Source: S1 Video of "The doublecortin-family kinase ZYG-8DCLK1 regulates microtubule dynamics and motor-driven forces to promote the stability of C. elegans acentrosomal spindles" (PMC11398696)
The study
The authors remove ZYG-8, a microtubule-binding doublecortin-family kinase, from C. elegans oocytes, whose meiotic spindles form without centrosomes, and test what it does there. ZYG-8 carries a degron tag, so adding auxin triggers its destruction.

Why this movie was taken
It is the no-auxin control for rapid ZYG-8 removal, so ZYG-8 is not depleted. emb-30(RNAi), which depletes a component of the anaphase promoting complex, was used to arrest oocytes in metaphase I with spindles already formed. The oocyte was dissected into medium with vehicle (ethanol) only. Green is GFP::tubulin (spindle microtubules); magenta is mCherry::histone (chromosomes). ZYG-8 also carries GFP, but it is not detectable at these settings. Single panel, spinning disk confocal, maximum intensity projection. The printed clock runs from 0 to 15 min over 31 frames, about 0.5 min apart (the methods state 20 s between stacks). Scale bar 5 µm.

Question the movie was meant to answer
What do the shape of the spindle and the positions of the chromosomes do over time in an arrested oocyte without auxin?

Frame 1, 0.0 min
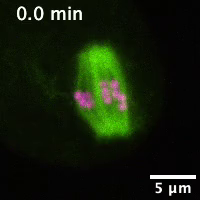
This is a *C. elegans* oocyte held in metaphase I, with a bipolar spindle built without centrosomes. In these oocytes, microtubules form near the chromosomes, and motors such as the kinesin KLP-18 sort their minus ends outward before the ends are gathered into poles. Six bivalents, each a pair of homologs joined by a crossover, normally align midway between the poles, flanked by lateral microtubule bundles. The APC would then trigger cohesin cleavage and anaphase; emb-30(RNAi) blocks that step, so the spindle has to be maintained rather than progress. Here ZYG-8 is still present, so this oocyte tests whether arrest, dissection and vehicle alone disturb a finished spindle.

The spindle is already bipolar, about 10 µm long, with tubulin densest toward two broad, rather blunt ends and sparser around the chromosomes. The bivalents occupy the middle region: three appear as separate rods roughly parallel to the spindle axis, as expected if their homologs face opposite poles. A clump at one flank probably contains the remaining bivalents overlapping in projection. No homologs have separated into two sets, consistent with the arrest. The chromosome-bearing flank has less tubulin and bulges outward, so the microtubule array is somewhat asymmetric from the start.

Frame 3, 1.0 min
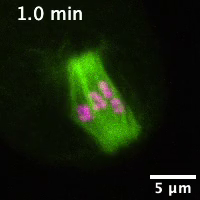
The spindle turns as a unit while keeping its bipolar organisation, so the forces holding its poles and chromosomes together outlast the movement. Its long axis tilts by roughly 15°, its length stays near 10 µm, and the bivalents still lie between the poles. The separate rods turn with the axis, as expected if they remain coupled to the surrounding microtubules.

In earlier work, dynein-driven rotation of the meiotic spindle depends on APC activity. That programme is therefore an unlikely cause here, and cytoplasmic flow or settling of the dissected oocyte is a better guess.

The clustered bivalents look more compact, and tubulin is now visible along their outer side. A bright microtubule bundle runs from one pole between this cluster and the other bivalents. The spindle has probably also rolled about its long axis, changing which chromosomes overlap in projection, though local microtubule rearrangement remains possible. No homologs have separated into two sets, so the arrest is holding.

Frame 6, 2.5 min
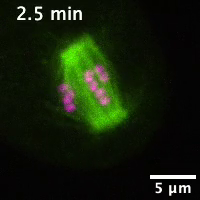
The spindle keeps rolling about its long axis as it drifts, and its poles and chromosomes travel together. The bivalents change sideways order within about half a minute, while the axis stays near its earlier tilt. Some shift toward one flank as others move in from the opposite edge, as expected for chromosomes on different faces of a turning barrel. They stay grouped around the middle, though one sits somewhat nearer a pole. The projected length falls slightly, to about 9.5 µm, which a small tilt in depth could explain without shortening.

Early in the roll, the central rods spread into more units, so the flank clump at 1.0 min probably did not hold all the missing bivalents; at least one was overlapped centrally. Chromosomes now form a chain along the sparse flank, outside the densest microtubules, with only faint tubulin beyond. They may be held there by thin lateral bundles, but gradual displacement from the array remains possible. Both poles persist, and no anaphase separation is visible.

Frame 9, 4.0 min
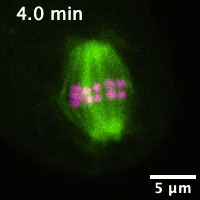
The spindle is holding its bivalents in an ordered metaphase plate, which becomes clear as it rolls to a new face. Its axis swings back by roughly 15–20°, mostly in the first half minute. The oocyte's near edge shifts by a little under 1 µm in that same half minute, so movement of the dissected oocyte itself may contribute to the swing. The chromosomes then spread from three overlapping groups into a row across the middle, mainly in the last half minute. Five columns are visible, and the larger one at the flank could hold two bivalents, making six.

Several columns resolve into two lobes stacked along the axis, probably homologs facing opposite poles. The lobes sit about 1.1-1.3 µm apart, close to the 1.1 µm at 2.5 min, so this is not anaphase. Spindle length reads near 10.5–11 µm, consistent with less tilt in depth. Such tilt probably explains the bivalent I placed nearer a pole, although some real congression is possible.

Faint microtubule bundles now curve around the outside of the flank bivalent toward both poles, making its displacement from the array less likely.

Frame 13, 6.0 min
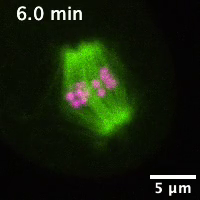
The spindle swings its axis again by roughly 15°, mostly in the first half minute, and the metaphase plate goes with it. The central bivalent shows the coupling best: its two lobes turn with the axis but stay about 1.1 µm apart, as expected if they are homologs still joined under the arrest and attached toward opposite poles. The row of bivalents stays broadly across the axis.

The barrel presents its broadest face at 4.5-5.5 min, about 8.5 µm across, as thin lateral bundles bow around the chromosomes on both flanks. By 6.0 min it is back to about 7 µm. So quick a reversal probably means that a broad, asymmetric barrel is rolling, though brief outward bowing of the bundles is possible. The two bivalents at one flank stagger, then line up into one overlapping rod, while the opposite cluster opens into a ring of about five or six lobes. That cluster may therefore hold three bivalents, supporting a total of six.

One pole now ends in two lobes with a notch, much as the opposite pole did at 4.0 min. These blunt poles probably gather several microtubule bundles, although slight splaying is possible. Projected length falls to about 10–10.5 µm, within the earlier range, so there is no clear sign of collapse or elongation.

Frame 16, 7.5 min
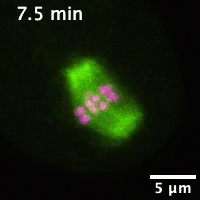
The spindle keeps its bipolar architecture while it continues to roll and turns by a further 10-15°, so different faces of the same metaphase plate come into view. The bivalents shift from two groups on either side of a tubulin-filled gap at 7.0 min to a continuous row across the middle half a minute later. Real sliding between microtubule bundles could contribute, but the group-wide reshuffling better fits rolling. The barrel also narrows steadily, from about 7 µm to 6 µm across, as expected if its slimmer face has now turned into view.

The bivalent now isolated at one flank has two lobes about 1 µm apart, roughly along the spindle axis, as expected for joined homologs under the arrest. Little tubulin is visible outside it, so its lateral bundles are thin or out of view, but it remains level with the plate.

The notched pole looks single, then two-lobed, then blunt again. This reversal weakens the splaying explanation and favours several gathered bundles seen from changing angles. Projected length is now about 9.5-10 µm, slightly below earlier values; depth tilt probably explains this, though slight shortening is possible.

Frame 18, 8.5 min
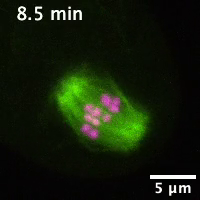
The spindle swings by about 20° without losing its alignment, roughly 10° in each half minute, and the joined homologs turn with it. The isolated flank bivalent rotates in the same direction while its two lobes stay roughly 0.9–1 µm apart, again favouring whole-spindle movement over chromosomes sliding individually.

The centre resolves into two two-lobed rods parallel to the new axis, plus a single lobe nearer one pole. That lobe probably belongs to a bivalent whose other homolog overlaps a central rod. One of the two central rods is shifted the other way, toward the opposite pole, as the near and far faces of a plate tilted in depth would be. With the flank bivalent and probably two in the opposite cluster, the count again reaches six, with no anaphase separation.

By 8.5 min, faint microtubules pass outside the isolated bivalent, and a thin bundle arcs around the opposite cluster. Rolling probably brought existing lateral bundles into view, though some could be newly assembled; either way, these bivalents are inside the array. Projected length is back above 10 µm, which weakens the case for real shortening at 7.5 min.

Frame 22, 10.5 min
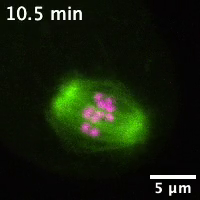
The spindle holds its metaphase organisation with little turning, and a small roll settles one question about its chromosomes. The single lobe seen at 8.5 min gains a partner by 9.0 min, about 1.1 µm away roughly along the axis, supporting my guess that its homolog was hidden. The pair still sits slightly nearer one pole, perhaps from depth tilt or a small real offset. The cluster also opens into about four lobes, fitting two bivalents, then packs together again. This supports a total of six.

The isolated flank bivalent keeps its 0.9–1 µm lobe spacing, and projected spindle length stays near 10 µm, so neither anaphase separation nor elongation is evident.

By 10.5 min, faint bundles bow well outside the chromosomes on both flanks, placing the isolated bivalent clearly inside the array. The barrel looks wider, probably because a broader face has rolled into view, though lateral bundles could be bowing outward or growing. One notched pole now reads as a flat bar, consistent with a broad pole made of several bundles.

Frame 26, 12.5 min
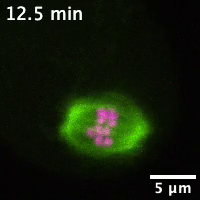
The spindle swings one way and then the other while staying bipolar, and its metaphase plate follows. It turns by roughly 10° in the first half minute, then back by about 20-25° over the next minute and a half, ending some 10-15° past its starting angle. The isolated flank bivalent turns the same way, its lobes staying about 1-1.2 µm apart, as expected for homologs still joined. A reversing swing favours cytoplasmic flow over steady, directed rotation. The spindle also moves about 1.5 µm toward the oocyte's edge while that edge stays put, so it is moving through the cytoplasm and is not simply carried by a settling oocyte.

Rolling probably accompanies the swing-back. The flank bivalent closes its gap with the central group, and denser microtubules now border its outer side. The wide bundles seen at 10.5 min are no longer obvious, which weakens the idea of lasting outward growth, though remodelling is possible. A lobe now stands out nearer a pole, but it is the opposite pole from the one the offset pair favoured at 9.0-10.5 min. That switch fits a depth-tilted plate rolling over better than steady displacement toward one pole. About nine lobes resolve, too few to confirm six bivalents here.

Projected length falls from about 10.5 µm to a little over 9 µm, the shortest so far. Both poles and the chromosome group stay intact, so tilt in depth is the likelier reason, although slight shortening cannot be excluded.

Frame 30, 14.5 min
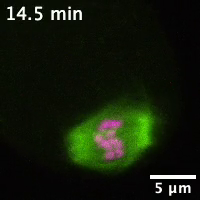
The spindle nears the end of the recording still bipolar, with homologs paired, so arrest, dissection and vehicle have not dismantled it. In earlier work, tubulin in *C. elegans* meiotic spindles recovers halfway after bleaching within about 5-15 s [PMC8225387, PMC9757581]. This steady architecture therefore probably reflects continual rebuilding and balanced forces at poles and midzone, conditions in which ZYG-8 is present, although turnover is not measured here.

The axis swings about 25-30°, mostly in the first half minute, while the spindle drifts about 1.5 µm toward the oocyte's edge. One flank now lies about 1 µm from that edge in projection, side-on and not pole-first. That is the orientation expected before the rotation that normally accompanies anaphase, though what pushed the spindle outward is not shown. The bivalent at one flank turns similarly, its lobes staying about 1-1.1 µm apart. The opposite four-lobed cluster staggers, then overlaps into a rod, fitting two bivalents brought into line by rolling. By 14.0 min, a central lobe near one pole gains a likely partner, again suggesting a hidden homolog.

One pole looks frayed at 14.0 min but blunt again by 14.5 min, so lasting splaying is unlikely. Length remains about 9.5-10 µm.

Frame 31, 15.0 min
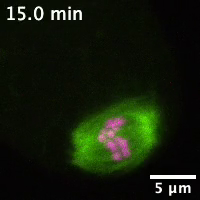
The spindle reaches the end of the recording still holding a bipolar metaphase configuration, so one arrested oocyte in vehicle, with ZYG-8 present, maintained it for 15 min. In the last half minute it drifts about 0.5 µm and turns roughly 5°, and the flank bivalents tilt the same way. It still lies side-on beside the oocyte's edge, with no rotation to bring a pole toward the cortex.

A small roll probably separates overlapping chromosomes. The central pair is now clearly two lobes about 1 µm apart, roughly along the axis, strengthening the hidden-homolog interpretation. The pair sits nearly 1 µm nearer one pole, on the same side as at 12.5 and 14.0 min but on the opposite side from the pair followed at 9.0-10.5 min. Depth tilt of a rolling plate therefore remains a good explanation, and a real offset of one bivalent is only possible. The four-lobed cluster still fits two bivalents; a sixth bivalent probably overlaps the opposite flank rod.

The denser tubulin at one pole looks broader and less bar-like, while the other is notched again, probably from viewing angle. Length stays near 10 µm, without elongation or homolog separation. Testing ZYG-8's contribution requires comparison with auxin-treated oocytes.

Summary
This acentrosomal spindle gathers microtubules into two broad poles around bivalents, and APC depletion keeps their homologs joined. It is bipolar at 0 min and stays so to 15 min. Its projected length varies between about 9 and 11 µm without a trend toward elongation, and is shortest at 12.5 min. In other work, tubulin in these spindles recovers halfway after bleaching within about 5-15 s [PMC8225387, PMC9757581]. The steady architecture therefore probably reflects balanced forces and continual rebuilding, which this movie does not measure.

The spindle ends about 5 µm from where it began and turns in reversing swings, for a net rotation of 90-100°. It moves away from the oocyte's edge until about 4-6 min, then back, and ends with one flank about 1 µm from that edge. It probably also rolls about its long axis, because the bivalents repeatedly change sideways order as a group and the barrel shows broad and narrow faces in turn. The roll shows the metaphase plate best at 4.0 min, as a row of two-lobed bivalents. Lobes stay about 0.9-1.3 µm apart, with no anaphase separation at 7.5, 12.5 or 15.0 min. A total of six bivalents fits several views but is never cleanly resolved.

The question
Without auxin, the arrested spindle keeps two poles and no lasting length change, and the chromosomes stay grouped near its middle with homologs joined. For this oocyte, the movie answers clearly on overall organisation: compare 0.0, 4.0, 7.5, 12.5 and 15.0 min. It answers only partly on finer changes. The plate is staggered at 2.5 min, straight at 4.0 min and staggered again at 15.0 min, so there is no steady loss of alignment, and depth tilt could explain much of this. Arrest, dissection and vehicle therefore did not dismantle the spindle within 15 min. The paper's auxin-treated companion (S2 Video) looks very different: measured the same way, that spindle lengthens from about 10 µm to 14 µm by 4.5 min and 19 µm by 15 min. The contrast links stability to ZYG-8, but one pair of oocytes needs replicates.

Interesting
1. The spindle swings, rolls and moves to the oocyte's edge although the APC is depleted. The oocyte's edge shifts somewhat in the first 7 min, so movement of the dissected cell may contribute then. It is nearly still from 9 min on, while the spindle moves about 2.5 µm farther, so the later movement is through the cytoplasm. In intact animals, inward yolk transport by kinesin-1 appears to push the spindle outward [PMC12475937]; flow of that kind is one guess here. I am confident of the swings and the approach, fairly confident of the roll, but not of the cause. Tracking yolk granules with and without kinesin-1 or dynein would test this.

2. Central bivalents sit up to about 1 µm off the middle, but the conspicuous one points toward one pole at 9.0-10.5 min and toward the other at 12.5-15.0 min. A plate tilted in depth and rolling over would do this, so imbalanced congression is not needed, though a small real offset is possible. My confidence in tilt is moderate, since no bivalent is tracked through every roll. Three-dimensional tracking of a marked chromosome would decide.

3. The barrel's width rises and falls: about 6 µm at 0 min, 8.5 µm at 4.5-5.5 min, 6 µm at 7.5 min and 7 µm at 15.0 min. Faint lateral bundles bow outside the plate in the broad views. The repeated reversal favours a flattened or asymmetric barrel seen from changing angles over progressive widening, though bundles could also bow reversibly. I am confident the outer bundles exist and that there is no steady broadening, less so about the true cross-section. Volume measurements in 3D and tubulin photobleaching would distinguish these.

